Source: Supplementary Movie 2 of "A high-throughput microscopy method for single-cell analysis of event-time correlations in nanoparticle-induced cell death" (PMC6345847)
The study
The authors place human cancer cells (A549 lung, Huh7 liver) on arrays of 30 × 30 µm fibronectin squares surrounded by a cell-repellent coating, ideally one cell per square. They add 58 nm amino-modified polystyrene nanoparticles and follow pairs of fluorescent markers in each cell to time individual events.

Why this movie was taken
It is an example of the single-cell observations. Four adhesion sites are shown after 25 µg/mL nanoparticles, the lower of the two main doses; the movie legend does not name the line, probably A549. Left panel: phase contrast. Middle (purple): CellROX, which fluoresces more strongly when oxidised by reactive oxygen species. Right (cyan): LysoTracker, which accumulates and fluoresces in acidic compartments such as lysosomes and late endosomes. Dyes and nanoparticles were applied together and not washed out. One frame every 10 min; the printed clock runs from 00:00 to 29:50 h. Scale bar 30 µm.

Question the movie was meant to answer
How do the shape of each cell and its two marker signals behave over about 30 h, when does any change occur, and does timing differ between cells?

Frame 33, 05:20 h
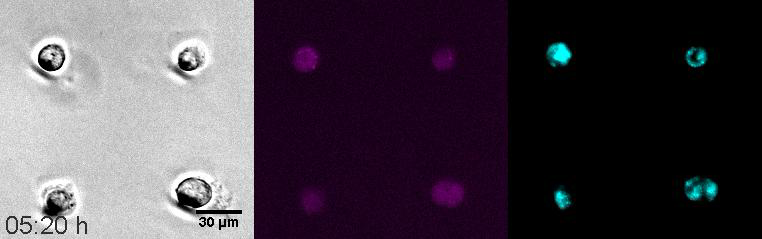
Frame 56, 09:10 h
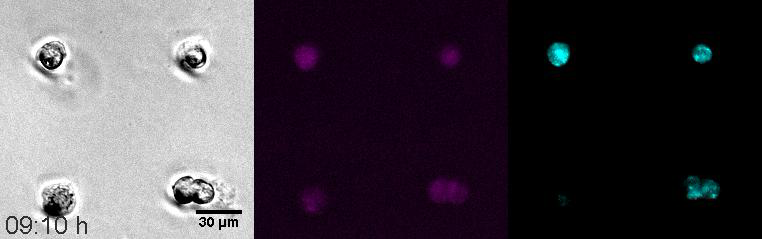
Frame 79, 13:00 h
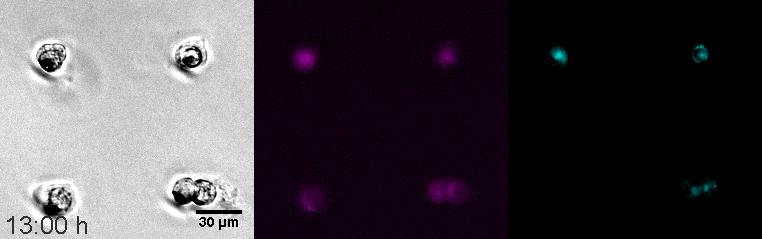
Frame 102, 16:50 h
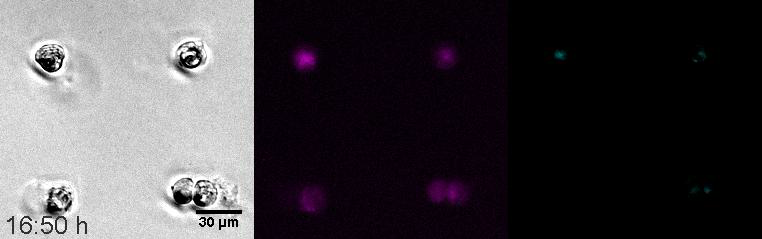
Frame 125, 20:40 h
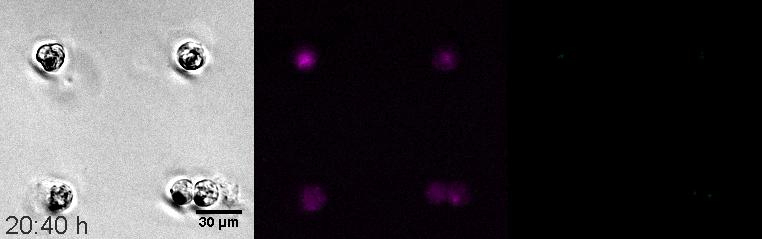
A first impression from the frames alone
CellROX jumps as the cell starts to balloon, hours after its acidity has gone. The earlier measurements put the CellROX gain at some 75% between 12:00 and 14:00 h, bracketing the first bud at 12:30 h, after a flat period of hours. LysoTracker had already disappeared by about 11:00 h. The tight coupling is to membrane swelling and not to acidity loss. This raises the possibility that CellROX here reports membrane permeability, with dye entering and binding, and not an oxidative burst. If so, onset times derived from CellROX in such assays would partly time membrane failure. A true mitochondrial burst driving the swelling is the rival explanation.

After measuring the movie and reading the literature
Stress-dye gain accompanies swelling in one cell
In one of two ballooning cells the total stress-dye signal rises by about 70% while the lit area grows by about 80%, but the other ballooning cell shows no rise and loses dye when its balloon collapses, so the movie cannot say whether the gain reflects swelling, dye entry or oxidation.

What cannot be tested comes first: these movies carry no membrane-integrity dye, scavenger or oxidation-insensitive dye alongside CellROX in nanoparticle-treated cells, so the cause of the rise is open.

The lower-left cell does what the first reader described, in outline. It loses LysoTracker between about 5 and 10 h, a bud appears at 12:30 h, and integrated CellROX climbs by about 70% over 11.6-14.5 h after hours without change. The change is far above the noise of empty patches. It is seen in 1 of the 2 cells that clearly balloon.

Three things change its meaning. First, it is a ramp of nearly three hours whose order relative to the bud is unresolved: 50 minutes before it in the raw fit, an hour after it once the shared rise is divided out. Second, the other three sites rise by 23-28% in the same window while the unwashed medium's fluorescence fades. Allowing cells to displace that background removes nearly all of their rise, but leaves +29 to +53% in this cell. Third, most of its gain is in area: the footprint grows 83%, and the added light lies mainly at the rim and in the balloon. Against a purely areal reading, the body itself brightens by about 8-18%, and spreading alone should not add light. Swelling is therefore the best single account, at about 0.45, with some extra fluorescence unexplained.

Coupling to membrane failure is not general. The upper-left cell balloons at about 21 h with no CellROX rise, and loses about 26% when its balloon collapses at 26.5 h. Under staurosporine, CellROX rises at propidium iodide entry in 2 of 101 sites, though it is then near the display floor. Permeability as a confound of CellROX Green is already discussed, and argued against, in bacteria.

The consequence drawn for event times misreads the assay. The paper takes the initial slope as ROS rate and the later drop as the burst. Acidity loss preceding the CellROX event is already plotted.

A weaker lead is the reverse: drops may time collapse. For CellROX this is 1 of 4 sites, with a counterexample in the lower-left cell, whose balloon pales without a drop. For LysoTracker in Movie 3 it is 8 of 13 sharp drops, against 7% for other cells at the same times. The finding is a real single-cell observation with an unsupported interpretation, and of low interest.

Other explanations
(a) Dye entry and binding through a permeabilised membrane, the first reader's idea (about 0.2). FOR: balloon pales at about 13:30-13:50 h, near the steepest part of the rise. AGAINST: UL shows no rise on ballooning and LOSES about 26% of CellROX at frames 159-161 as its balloon pales and collapses; rise at PI onset in only 2 of 101 staurosporine sites (weak, display floor); the dye is cell-permeant, and PMC5359317 cites Triton permeabilisation leaving its signal unchanged (bacteria). Not excluded.
(b) A real late ROS increase (about 0.25). FOR: residual gain after background bound; modest body brightening; raw fitted onset before the bud. AGAINST: most of the gain is areal; onset moves after the bud once the common trend is removed.
(c) Pure artefact: fading background, focus, compression (about 0.1 for LL's excess; likely for the shared 23-28%). LL exceeds the bound, and the panel is not saturated; focus was not measured separately.

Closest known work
NEAREST: PMC5359317 (opened): treats altered permeability and dye uptake as confounds of CellROX Green, gates on size and uptake, finds no correlation of PI staining with CellROX-high signal; bacteria by flow cytometry, no ballooning time course. Left as new: one cell's time course in which CellROX total and area rise together around ballooning. 
PMC6345847 (source, opened): same markers and the acidity-loss-before-CellROX-event order; times the drop, not a rise with ballooning. 
PMC10927726 (opened): CellROX Green marks nuclei and is associated with sperm damage; end-point. 
PMC13407569 (opened): oxidised CellROX Green binds DNA to fluoresce strongly; plate assay. 
PMC10657445 (opened): swelling drives NINJ1 oligomerisation in necrosis, ROS neither sufficient nor required; no CellROX trace in passages read. 
PMC4169620 (opened): PS-NH2 lysosome, mitochondria and membrane markers by dose; no CellROX in passages read.

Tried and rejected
Phase-threshold area was too noisy for swelling and is used only for UL's collapse; phase-dissimilarity peaks are shared by cells (focus or field changes). The Movie 3 permutation in a check is invalid (a slice trimmed the time axis); redone in a check. Tight bud-linked onset rejected: its sign depends on common-trend correction. Raw LL aperture sum without background subtraction is flat (111-116 from 11 to 15 h); this goes against a large gain, but falling background over empty pixels in the aperture contributes to it, so the area-restricted bound of a check (+29 to +53%) is the fairer figure. My first statement that brightness per area is flat was too strong: half-max mean and peak rise.

